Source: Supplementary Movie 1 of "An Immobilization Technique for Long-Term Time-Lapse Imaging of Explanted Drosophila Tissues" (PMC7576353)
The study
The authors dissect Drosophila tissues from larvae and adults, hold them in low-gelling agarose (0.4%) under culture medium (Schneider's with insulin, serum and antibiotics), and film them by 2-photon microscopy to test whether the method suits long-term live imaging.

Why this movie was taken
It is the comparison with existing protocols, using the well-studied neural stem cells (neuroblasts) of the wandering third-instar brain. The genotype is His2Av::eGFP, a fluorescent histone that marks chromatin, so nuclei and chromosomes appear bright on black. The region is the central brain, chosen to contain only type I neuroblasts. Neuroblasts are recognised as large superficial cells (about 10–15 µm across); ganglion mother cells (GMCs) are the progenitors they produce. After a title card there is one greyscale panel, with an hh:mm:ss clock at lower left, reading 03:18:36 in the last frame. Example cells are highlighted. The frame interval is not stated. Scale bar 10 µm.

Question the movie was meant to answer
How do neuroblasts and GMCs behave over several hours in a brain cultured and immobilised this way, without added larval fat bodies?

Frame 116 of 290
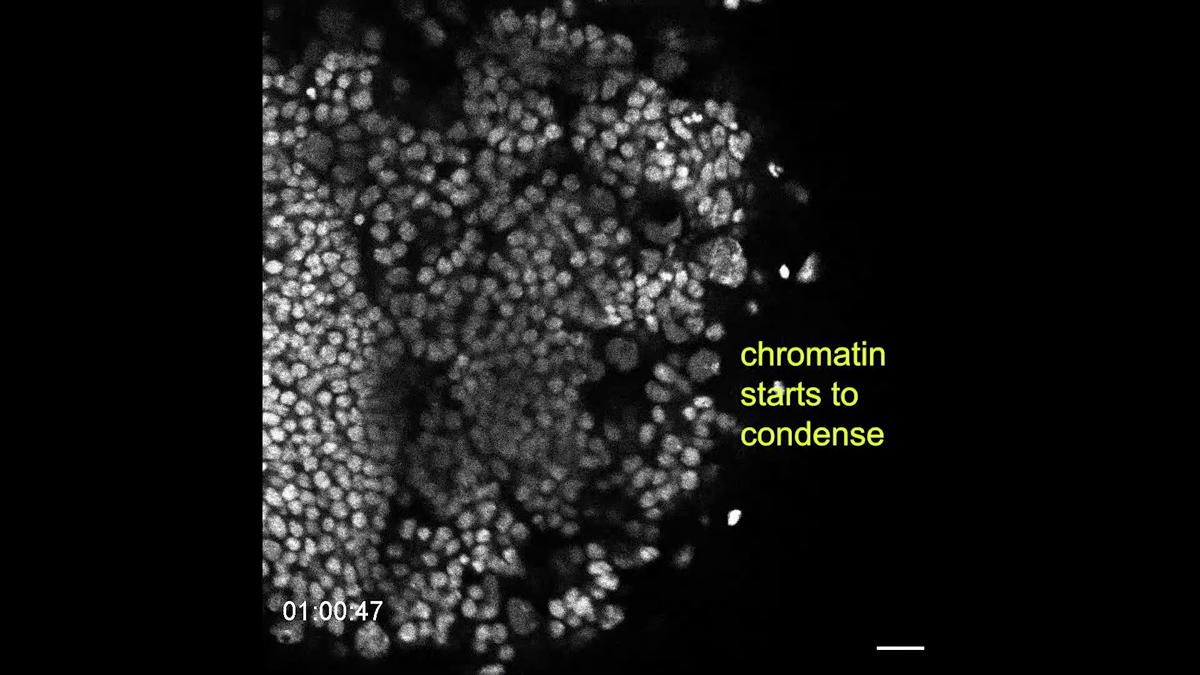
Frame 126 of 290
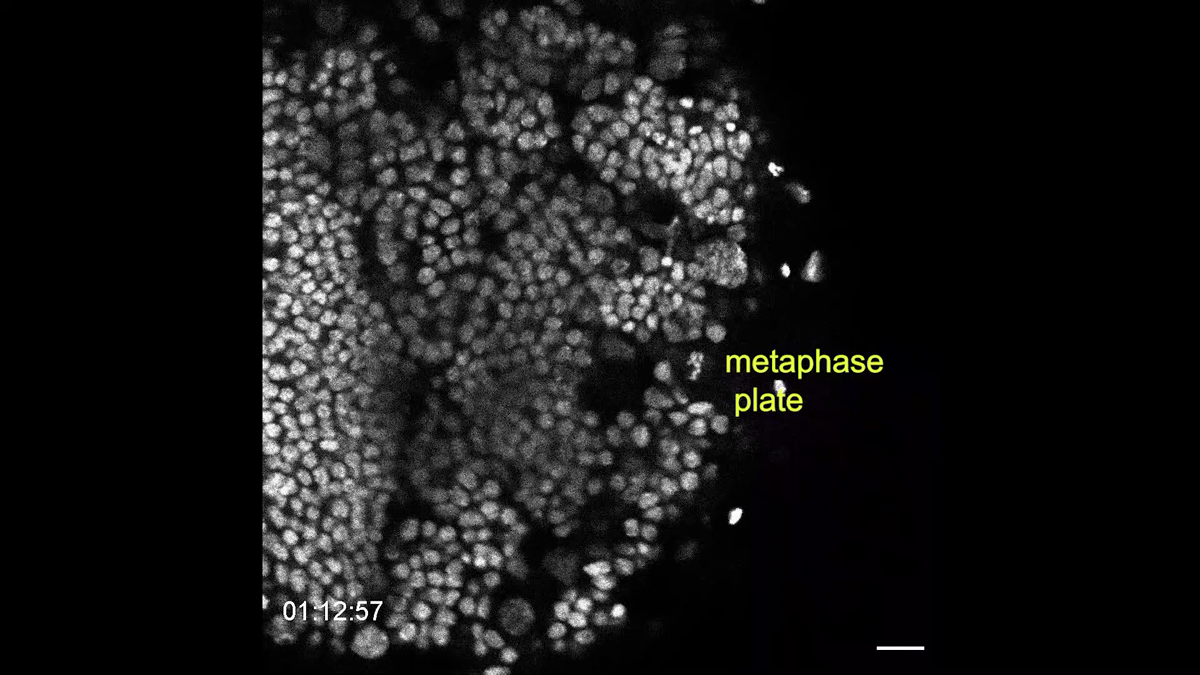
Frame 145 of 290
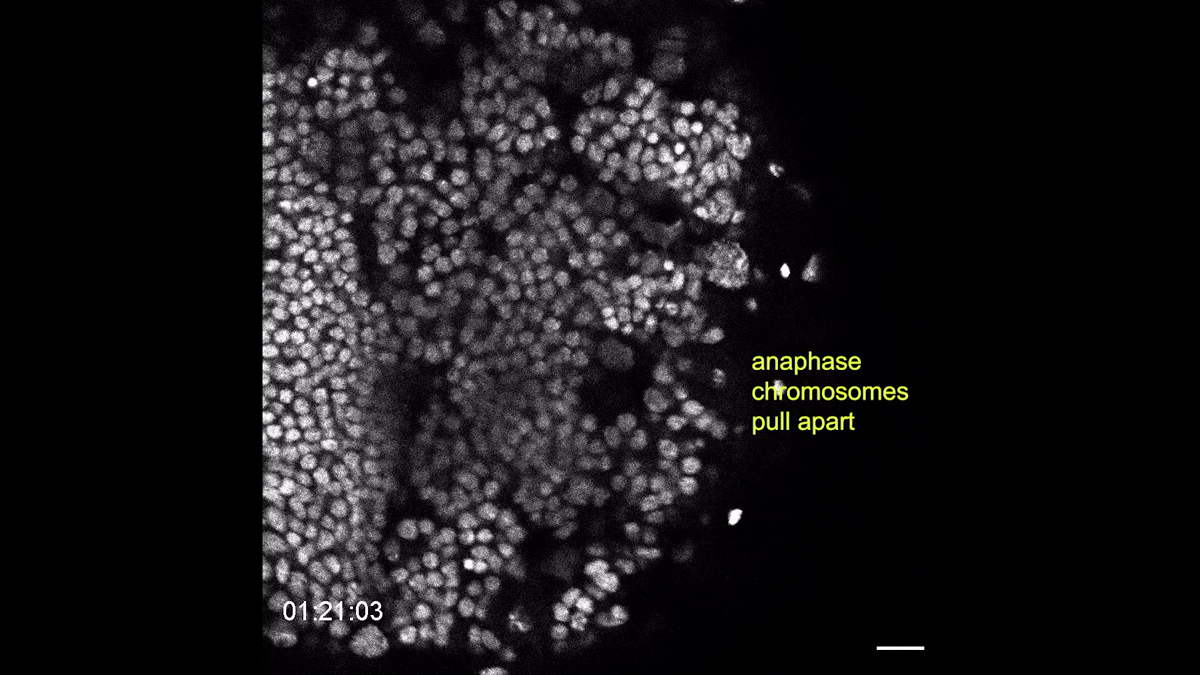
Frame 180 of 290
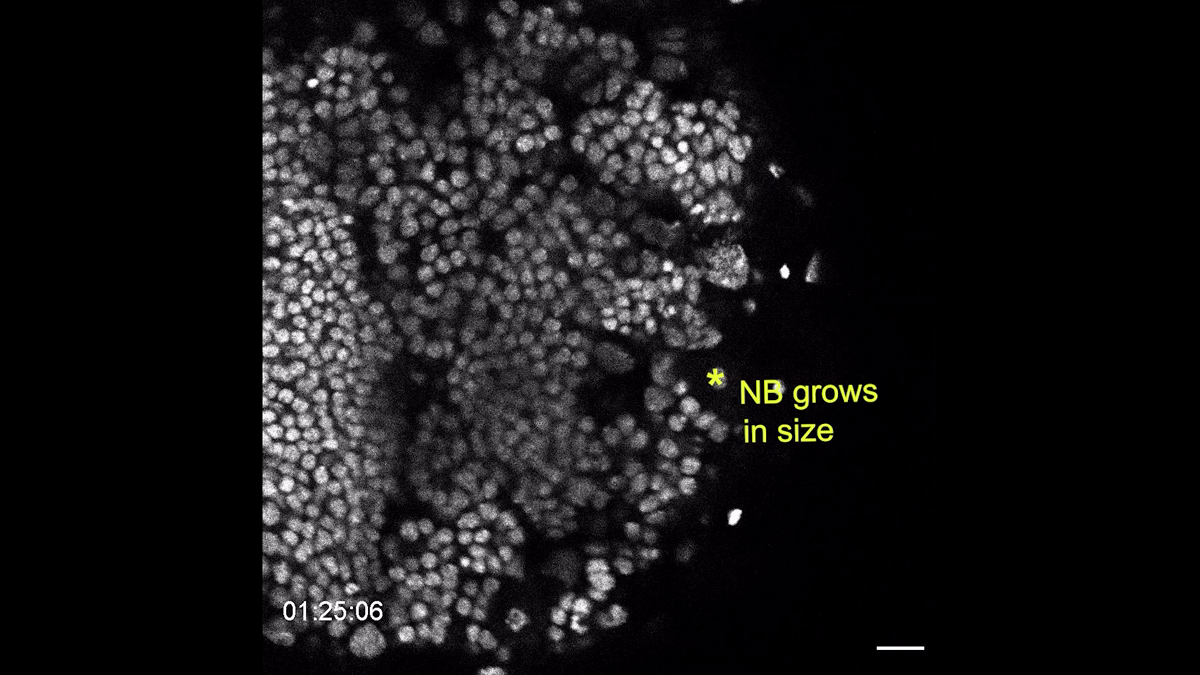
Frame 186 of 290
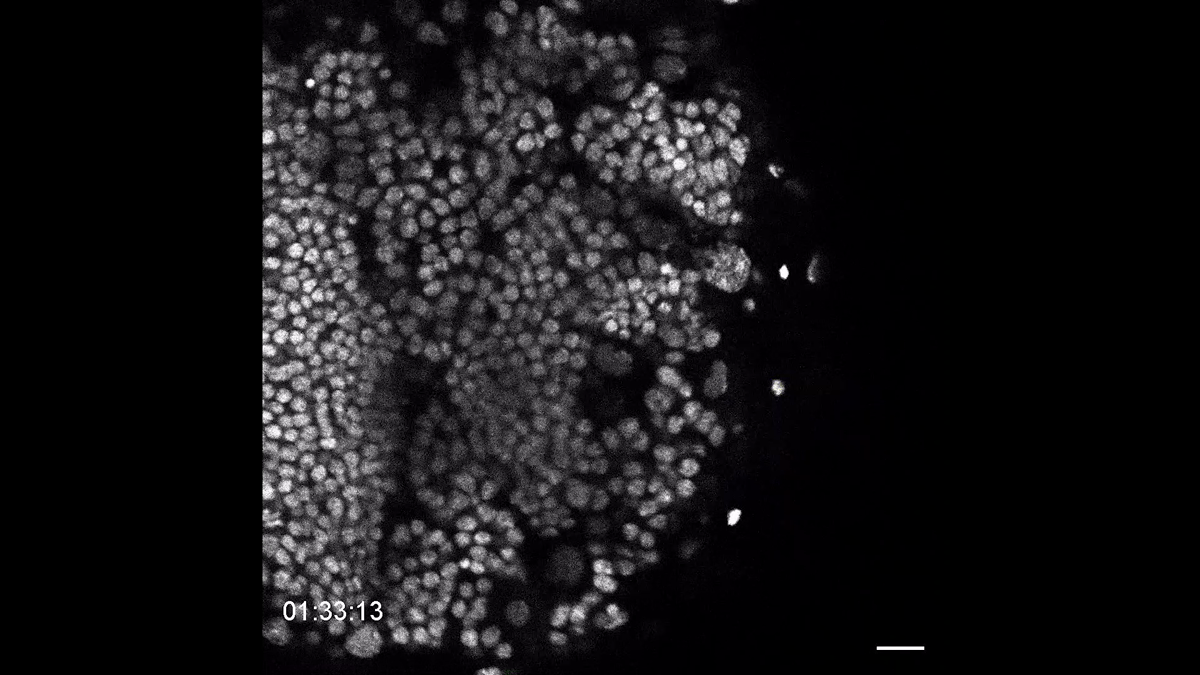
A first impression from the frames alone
A thin histone-positive strand seems to run from the cup-shaped neuroblast nucleus toward a small bright body among the progeny. Seen: the nucleus has a concave edge with pointed corners from about 0:56. At 1:12:57 a thin labelled strand, several micrometres long, runs from one corner toward a compact bright body at the edge of the progeny cluster. Small labelled dots lie along this path at 0:56-1:07, and a pointed horn remains at 1:21-1:25. The notes describe the cup but not the strand. Known: labelled histone marks chromatin, and trailing chromatin can link sister nuclei after a faulty anaphase. Inference: this could be a chromatin or nuclear bridge left from the division at about 38 min, a nuclear tube pulled out by the cytoskeleton, or a flattened cortex-glial nucleus wedged between cells. The strand is sharpest at one clock time only, because frames 126-138 hold the same scan.

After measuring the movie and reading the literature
Strand by stem-cell nucleus: probably neighbouring objects overlapping
In one fly neural stem cell a thin glowing strand really does join its cup-shaped nucleus to a bright dot among its offspring, but the gap was dark soon after division and filled later as a separate rod-shaped object shifted toward the nucleus, so in this one optical section it looks more like overlapping neighbours than a leftover DNA bridge.

What cannot be tested comes first: this is one optical section of one cell (1 of 3 neuroblasts followed), without a z-stack or lamin, membrane or glial marker. Physical continuity and the identity of each object are therefore inferred.

The strand is real signal. The neuroblast divides at about 0:38 and reforms a nucleus that becomes deeply cupped. At 1:12:57 a labelled strand just over 1 um wide crosses about 4 um of dark gap to a saturated body. Gap signal is raised in 13 of 13 scans from 0:54 to 1:19 (31-62 grey levels), while the gap between the same nucleus and its left neighbour stays at 11-19. Blur or noise alone does not explain this. The end-body, however, is present for only the last 7 of those scans.

The history speaks against a bridge left from division. In 5 of 5 scans at 0:44-0:52 the nucleus and a bright compact body are both in view and the gap between them is dark (14-29). That body then dims, lengthens and shifts about 2 um toward the nucleus, filling the gap from the progeny side. The bright end of the strand first appears at 1:06, about 17 px from the rod, and stays compact for at least 26 minutes. The horn is on the opposite rim of the nucleus. I therefore favour separate neighbours that overlap or abut (about 60%). A thin rod-shaped nucleus beside 1 of the 2 other neuroblasts shows that such shapes occur.

Several results go against this or limit it. The rod ends up touching the nucleus, so contact or a nuclear extension remains possible (about 18% as a rival; 10% as a truly new finding). No equally clear strand was found elsewhere. The rod's brightening as neuroblast chromatin falls fits a newborn GMC, and GMC nuclei are known to stay small, but bright signal was already at or near this site before division, so that identity is about even. My earlier suggestion of a focal step did not survive image alignment: the 1:12:57 scan is disturbed, but a plane change is not shown.

Fig. 1, the relevant text and Data Sheet 1 with Supplementary Fig. 1 do not mention the strand; Fig. 1B shows another cell. The nearest paper opened, PMC5569077, reports trailing chromatin during cytokinesis in cells with engineered long chromosome arms, which differs in cause and timing. Movies 2 and 5 carry no comparable label. Nothing new is established.

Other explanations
1. Chromatin bridge left from the 0:38 division (about 7%). For: roughly along the division axis. Against: no in-plane link in 5 of 5 scans at 0:44-0:52, when it should be clear; the end-body appears 26 min after telophase at another position. An out-of-plane bridge cannot be excluded.
2. Nuclear extension, or contact/merging of the nucleus with the rod (about 18%). For: the rod moves 2 um to the nucleus; the nuclear edge is pointed there at 1:17-1:21. Against: the gap fills from the separate object's side. Needs lamin and z-stack.
3. Flattened cortex-glial nucleus (about 8%). For: thin, wedged between cells. Against: it derives from a compact saturated body. Needs Repo.
4. Dying-cell debris (about 7%). For: end-body compact for at least 26 min, and some bright signal at the rod site predates division. Against: no fragmentation seen. Needs a death marker.
5. Noise, repeated frames or blur alone: rejected; 13 of 13 independent scans exceed the control gap.

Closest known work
Nearest opened: PMC5569077 (passages): neuroblasts with over-long chromatid arms show trailing chromatin at the midzone. Same: neuroblast-GMC pair and a histone marker. Different: engineered arms, during anaphase/cytokinesis, not a gap that fills 15-35 min later.
PMC8491657 (opened, passages): the GMC nucleus stays small while the neuroblast nucleus grows, about 37-fold larger. Compatible with a small compact sister; passages read describe no strand.
Abstract only: PMC9485224 (fused neuroblast-GMC cells), PMC7886193 (acentric chromosomes), PMC10635556 (cortex glia).
Left as new: at most an unexplained late contact in one cell; nothing established.

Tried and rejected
Focal shift as the cause: withdrawn. Unaligned correlation across 1:10-1:14 fell to 0.80 (normally about 0.91), suggesting a step, but after alignment it is 0.898, and the low values instead involve the 1:12:57 scan itself (0.817 and 0.872, with shifts of up to 1 px). The scan is disturbed, but a change of plane is not shown.
Ridge search: 9 hits in 29 scans, 2 of them this strand; the other 7 are rods or pale nuclei. It missed the strand in adjacent scans, so it is a weak test of absence.
Cup unique to this cell: solidity of the highlighted neuroblast mostly 0.84-0.97 (one merged-object value, 0.76, set aside) and of the lower one 0.83-0.98, so the deep cup is in 1 of 3, while milder lobing is shared.
Later fate: the nucleus rounds up in a large dark cell, with no lasting strand.

